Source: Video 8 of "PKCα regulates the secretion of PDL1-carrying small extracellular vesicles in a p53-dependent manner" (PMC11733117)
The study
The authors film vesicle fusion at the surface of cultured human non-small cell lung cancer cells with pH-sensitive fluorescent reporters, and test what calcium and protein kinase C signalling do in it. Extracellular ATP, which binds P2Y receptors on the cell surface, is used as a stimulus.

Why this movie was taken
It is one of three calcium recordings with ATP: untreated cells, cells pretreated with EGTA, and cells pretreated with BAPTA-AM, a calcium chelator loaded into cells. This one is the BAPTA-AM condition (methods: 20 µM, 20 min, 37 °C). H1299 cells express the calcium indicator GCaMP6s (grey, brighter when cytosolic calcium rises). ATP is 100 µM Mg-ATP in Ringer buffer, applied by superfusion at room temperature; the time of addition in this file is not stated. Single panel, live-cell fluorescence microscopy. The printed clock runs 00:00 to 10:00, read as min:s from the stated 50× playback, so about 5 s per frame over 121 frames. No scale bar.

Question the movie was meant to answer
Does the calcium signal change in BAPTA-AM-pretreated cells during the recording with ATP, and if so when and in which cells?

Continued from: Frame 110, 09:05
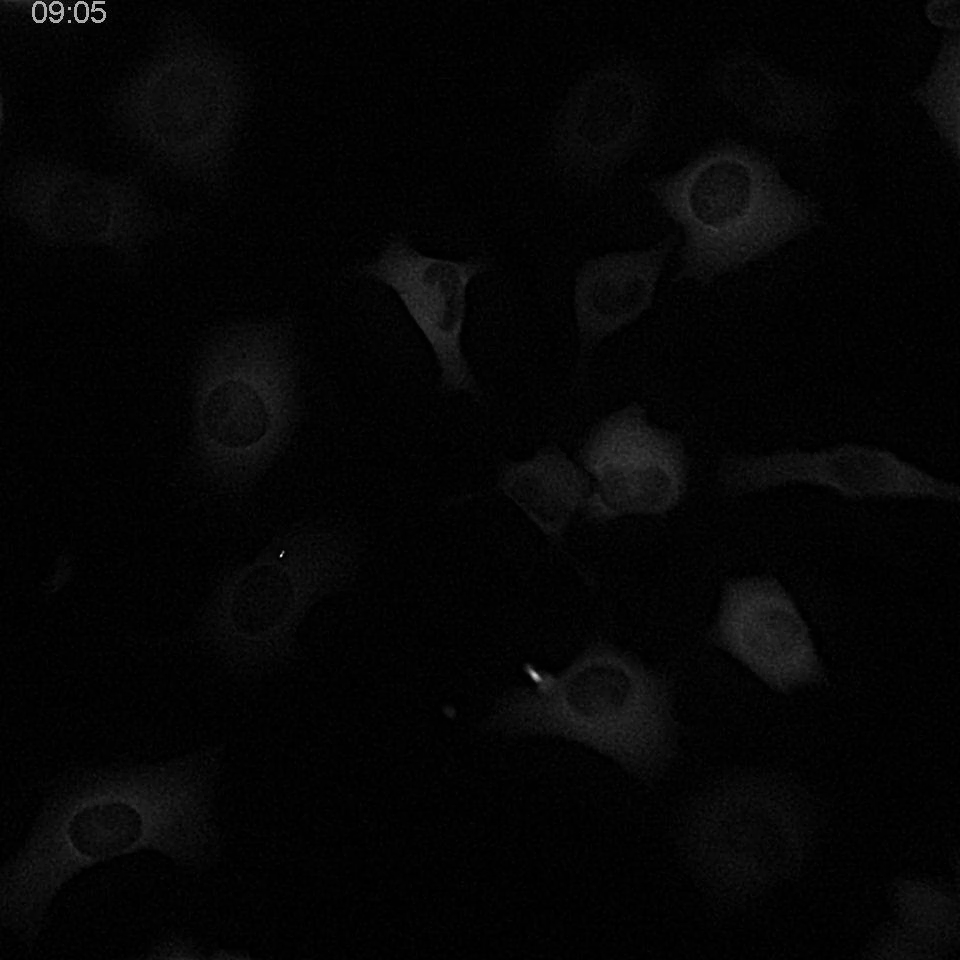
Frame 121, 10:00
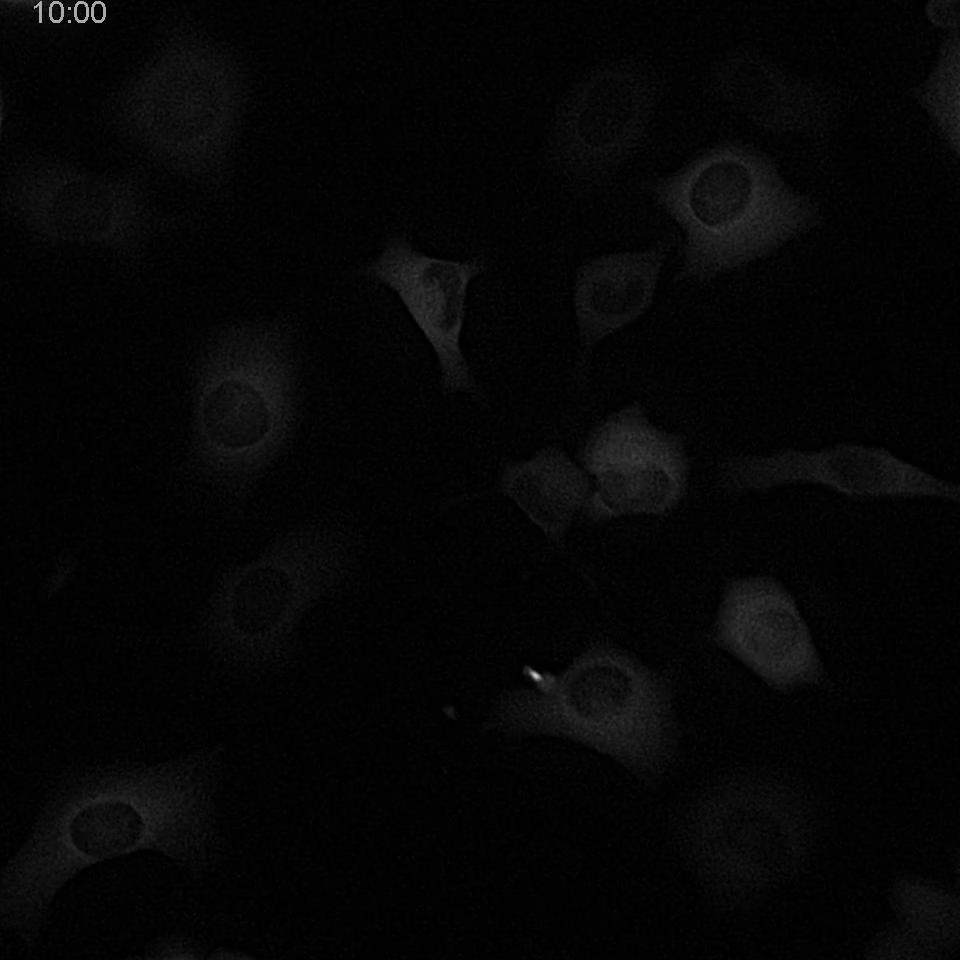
The cells end the recording without a second calcium rise: from 09:05 to 10:00, GCaMP6s brightens in none of them, and the touching pair keep their contact and thin processes. The bright point over the faint left-hand cell is gone in the next sample and leaves no signal in the cytoplasm, which weakens the calcium-puff reading further. A dim patch beside the streak in the clump is probably the rounded body, still without another rise. The cell beside the clump and the lower left cell hold at about 1.2 times their level before the response, which could be slightly raised calcium or the refocusing after 08:15.

Over ten minutes, the rounded body and the lower-edge structure rose at 03:35 to 03:40, and the two spread cells beside them from about 03:55, peaking near 05:00 and recovering by about 06:35. All other spread cells stayed at or within a few percent of baseline. If ATP caused these rises, BAPTA probably held calcium down in most cells and slowed it in two. A calcium ionophore at the end would show whether the silent cells could still report calcium.

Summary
In many cells, ATP acts through P2Y receptors, phospholipase C and IP3 to release ER calcium, and store-operated entry can prolong the rise. BAPTA captures that calcium inside the cell, so GCaMP6s should report less of it.

The recording opens on the tail of an earlier rise: the rounded body in the clump, the lower-edge structure and the cell beside the clump fall steeply in the first 20 to 35 seconds, while other cells show mainly a slow, shared fade that fits bleaching. A quiet baseline follows. The rounded body flares by 03:35 and the lower-edge structure from 03:40. From about 03:55 two spread cells follow: the cell beside the clump, which reaches about 2.5 times baseline, and the cell at the lower left, about 1.9 times. Both peak near 05:00, fall to half by about 06:05 to 06:15, and end at about 1.2 times. The touching pair and the other spread cells show no clear rise. Focus drifts throughout, with refocusing at about 07:50 and 08:30, but it does not explain these rises: the lower left cell brightens while it blurs.

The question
Yes, in a minority of cells. Calcium rises in the rounded body (03:35), the lower-edge structure (03:40) and two spread cells (about 03:55 to 06:35); the polygonal cell gains at most about 6%, and the rest stay at baseline. In the untreated recording nearly every cell flares between 03:05 and 03:10, by roughly thirteenfold at the median and probably more because the display clips; in the EGTA recording no cell shows a comparable rise. Against that control, the BAPTA-treated cells respond in fewer cells, later, more slowly and more weakly, as expected from partial buffering. The ATP time is not stated. A small, even background step at 03:05, like the one at 03:00 in the other two recordings, suggests that solution reached the cells then. One field per condition cannot exclude differences in P2Y responsiveness.

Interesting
1. The rounded body, the lower-edge structure and the cell beside the clump were already recovering from a rise at 00:00 and rose again later. Something other than the ATP step, such as handling or flow, may trigger them, or they may be poorly buffered cells that respond easily. I am confident of both falls and rises, but not of the cause. A longer baseline and a buffer-only superfusion would test this.

2. Each responding spread cell lies beside a flaring structure and starts 15 to 20 seconds after it. This could be a relay, for example ATP released from the neighbour, or simply slow filling of BAPTA after a shared ATP arrival. Light spilling from the flares is unlikely, because the flares dim while the cells still brighten. Confidence in a relay is low; apyrase or a P2Y blocker could test it.

3. EGTA left no clear response, although IP3 should still release stored calcium when outside calcium is removed. The signal may therefore depend mainly on entry, or EGTA pretreatment may have emptied the stores. Slow entry could also explain the gradual climb here. Confidence is low; brief calcium removal just before ATP, with an ionophore to check the stores, would separate these.

